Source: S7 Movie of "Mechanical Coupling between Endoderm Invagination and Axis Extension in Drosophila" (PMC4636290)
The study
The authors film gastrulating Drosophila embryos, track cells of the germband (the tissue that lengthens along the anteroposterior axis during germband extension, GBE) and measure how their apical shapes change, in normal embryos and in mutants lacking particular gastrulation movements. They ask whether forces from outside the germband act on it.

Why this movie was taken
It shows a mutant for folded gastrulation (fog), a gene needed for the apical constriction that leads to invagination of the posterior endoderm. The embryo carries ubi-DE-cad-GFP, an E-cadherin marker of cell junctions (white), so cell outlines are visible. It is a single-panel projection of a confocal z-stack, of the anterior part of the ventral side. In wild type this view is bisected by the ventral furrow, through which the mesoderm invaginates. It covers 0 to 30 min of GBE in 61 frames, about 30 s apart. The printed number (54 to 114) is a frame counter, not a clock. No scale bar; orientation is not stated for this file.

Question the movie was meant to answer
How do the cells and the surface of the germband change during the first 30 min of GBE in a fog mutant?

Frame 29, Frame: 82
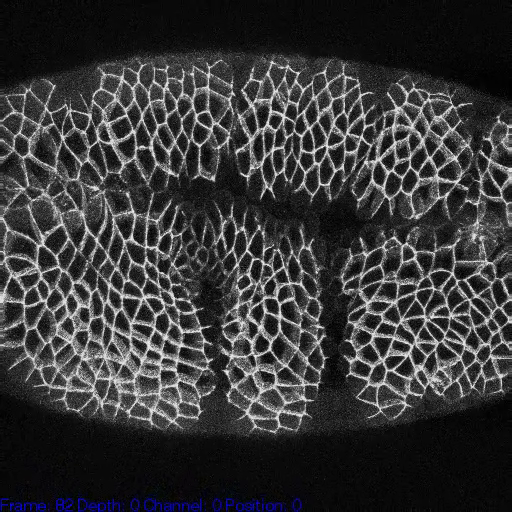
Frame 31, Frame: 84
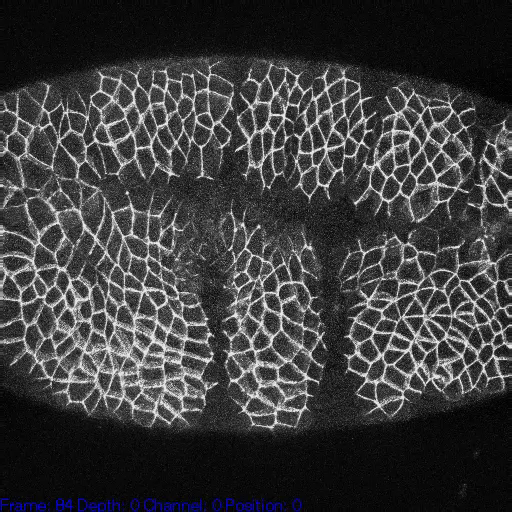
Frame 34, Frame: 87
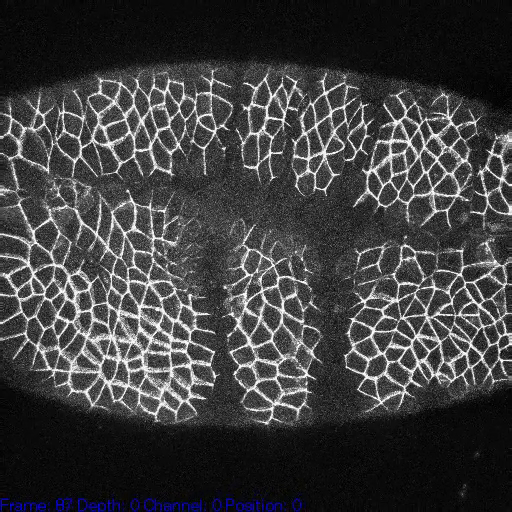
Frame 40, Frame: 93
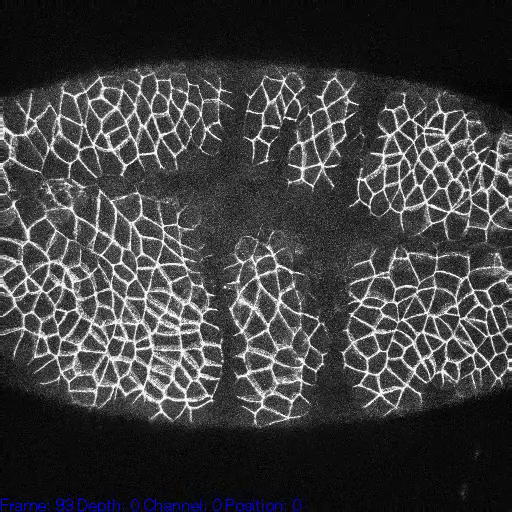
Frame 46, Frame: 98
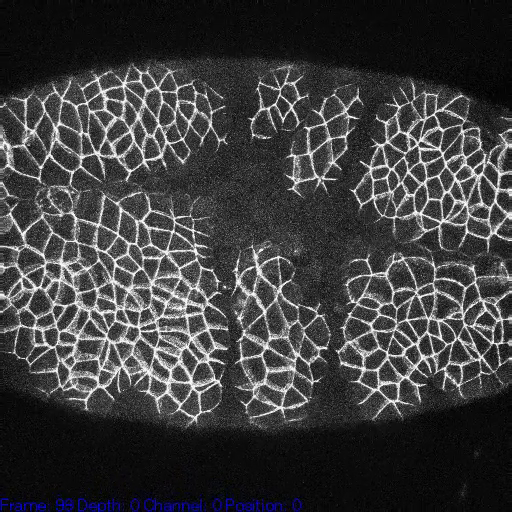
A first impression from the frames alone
A ladder of cells lengthened along the axis forms inside a sheet thought to be compressed along that axis. Frames show stacked cells that are short dorsoventrally and long along the axis. By frames 57-61 they form an almost single-file column with a nearly continuous, straight dorsoventral junction line along one side. Uniform axial compression should make apices narrow along the axis, so this shape is unexplained. A tensile boundary cable is possible, since actomyosin is known to accumulate at parasegment boundaries during extension. Dorsoventral crowding, pull from the fold or tilt of the apices could also explain it.

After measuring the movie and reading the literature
Cells stretched beside an abnormal fold
In one fly embryo whose gut end fails to fold in, cells near an abnormal fold, including a small ladder-like stack, became longer along the body axis because the tissue there was being stretched rather than squeezed, which the authors had already reported.

What would be needed for the strongest reading, a tensile boundary cable making a ladder of stretched cells, cannot be run here: the movie has no myosin, no stripe marker, no laser cut and no z-stack. What can be tested is whether the cells lengthen, where, and whether the sheet around them is compressed.

The row is there. At frame 57, 6 of 7 column cells are at least 1.7 times longer along the axis than across it, against 1 of 19 hand-picked neighbours, and elongation clusters in columns. But real lengthening is clear in only 2 of the 7, the two that could be followed from frame 11 (17 to 32 px and 13 to 21 px). Two others do not lengthen, and part of the ladder look is side wall seen at an angle. Lengthening is early, mostly before frame 41, and neighbours towards the fold lengthen too. A stack of five is only modestly unusual.

The claimed paradox fails. Tissue around the stack is stretched 1.34-fold along the axis and narrowed to 0.75 across it over frames 25-57. A whole-field test then asked where cells lengthened. Over frames 15-41, 16 of 18 cells next to the fold gained more than 15% in axial length, against 7 of 17 farther away; in the anterior block the gain falls with distance from the fold (Spearman -0.53, n=58), and 15 of 16 cells between the folds gained. The gradient disappears after frame 41, and tissue stretch itself is high even far from the fold, so the fold is associated with the cell lengthening but not shown to cause it.

The source paper says the same: folding stretched germband cells locally, and S5B plots elongation beside both folds from about 7 minutes. Wild type shows little at this position (Fig 1E).

The straight line is the straightest dorsoventral path at frames 49-61, but paths just as straight occur elsewhere at frames 29 and 37, and its E-cadherin is at most slightly high. It may be one of the boundaries known to straighten during extension, which is untested here.

Stacks of six or more such cells also occur in 3 of 4 other movies, though many are no longer than chance and all are posterior views. There is one fog embryo.

What remains new is a regular row of seven cells and a possible boundary in one embryo. The observation is partly confirmed, the compression puzzle is not supported, and the general effect is already in the source paper.

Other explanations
1. Boundary cable (about 35% that the line is a parasegment or other stripe boundary; about 10% that it causes the ladder). Needed tests: myosin, stripe marker, laser cut; none can be run here. For: such boundaries straighten in normal GBE, and the path at x 149-157 is straightest at frames 49-61. Against: equally straight paths lie elsewhere at frames 29 and 37; E-cadherin is only slightly high at frames 53-61 and not at 49 (198 against 199); cells lengthen before the line stands out.
2. Tilt (about 15% as main cause; some contribution likely). Needed test: z-stack, not available. For: hazy side walls in cells 96 and 108. Against: DV tilt cannot lengthen cells in AP, and cells 88 and 79 (2 of 2 with long tracks) lengthen; they move towards the flatter midline while DV falls or stays. AP slope near the fold was not measured, and it would shorten rather than lengthen AP.
3. DV crowding: seen as tissue convergence (DV x0.75) and probably a joint cause; cell 115 narrows in DV only.
4. Chance regularity of the row within a stretched zone (about 25% for the ladder look itself): p=0.024-0.050 for a stack of 5, chosen after the fact.
5. Projection change or splice: rejected.

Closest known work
Nearest: PMC4636290 (source; opened by keyword). Same genotype, very probably same embryo, same AP elongation beside the folds; left as new is only a regular row of 7 cells and a straight path in one embryo. PMC4915814 Tetley 2016 (opened by keyword): parasegment and two further boundaries carry Myosin II and straighten during GBE; same kind of line, with markers, no ectopic folds. PMC9687003 (opened by keyword): boundary straightness needs Tartan during GBE; not fog. PMC5964650 (opened by keyword): boundary tension and later grooves; cells elongate along the boundary, unlike the ladder cells. PMC12527948 (opened by keyword): ectopic folds at the head-trunk boundary in cephalic furrow mutants; different folds. PMC11081494 (opened by keyword): cell stretch and DV shortening in WT and twist; no folds.

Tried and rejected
Frame splice or projection jump. Pure tilt. A ladder special to fog. My own first reading that the column lengthens while equally strained tissue on the left does not for an unknown reason: a check shows a gradient with distance from the fold that covers it. Whole-block AP elongation (median log AP/DV -0.30 to 0.07, frames 25-61). Hand-picked strain groups and x-bins were noisier and were replaced by a radius rule with bootstrap and a whole-field retrack. The whole-field retrack has its own limits: cells lost from tracking are missing (149 cells for frames 15-41). Segmentation errors: cell 96 at frame 41, cell 88 at frame 49. Pixel scale is inferred from S5B.

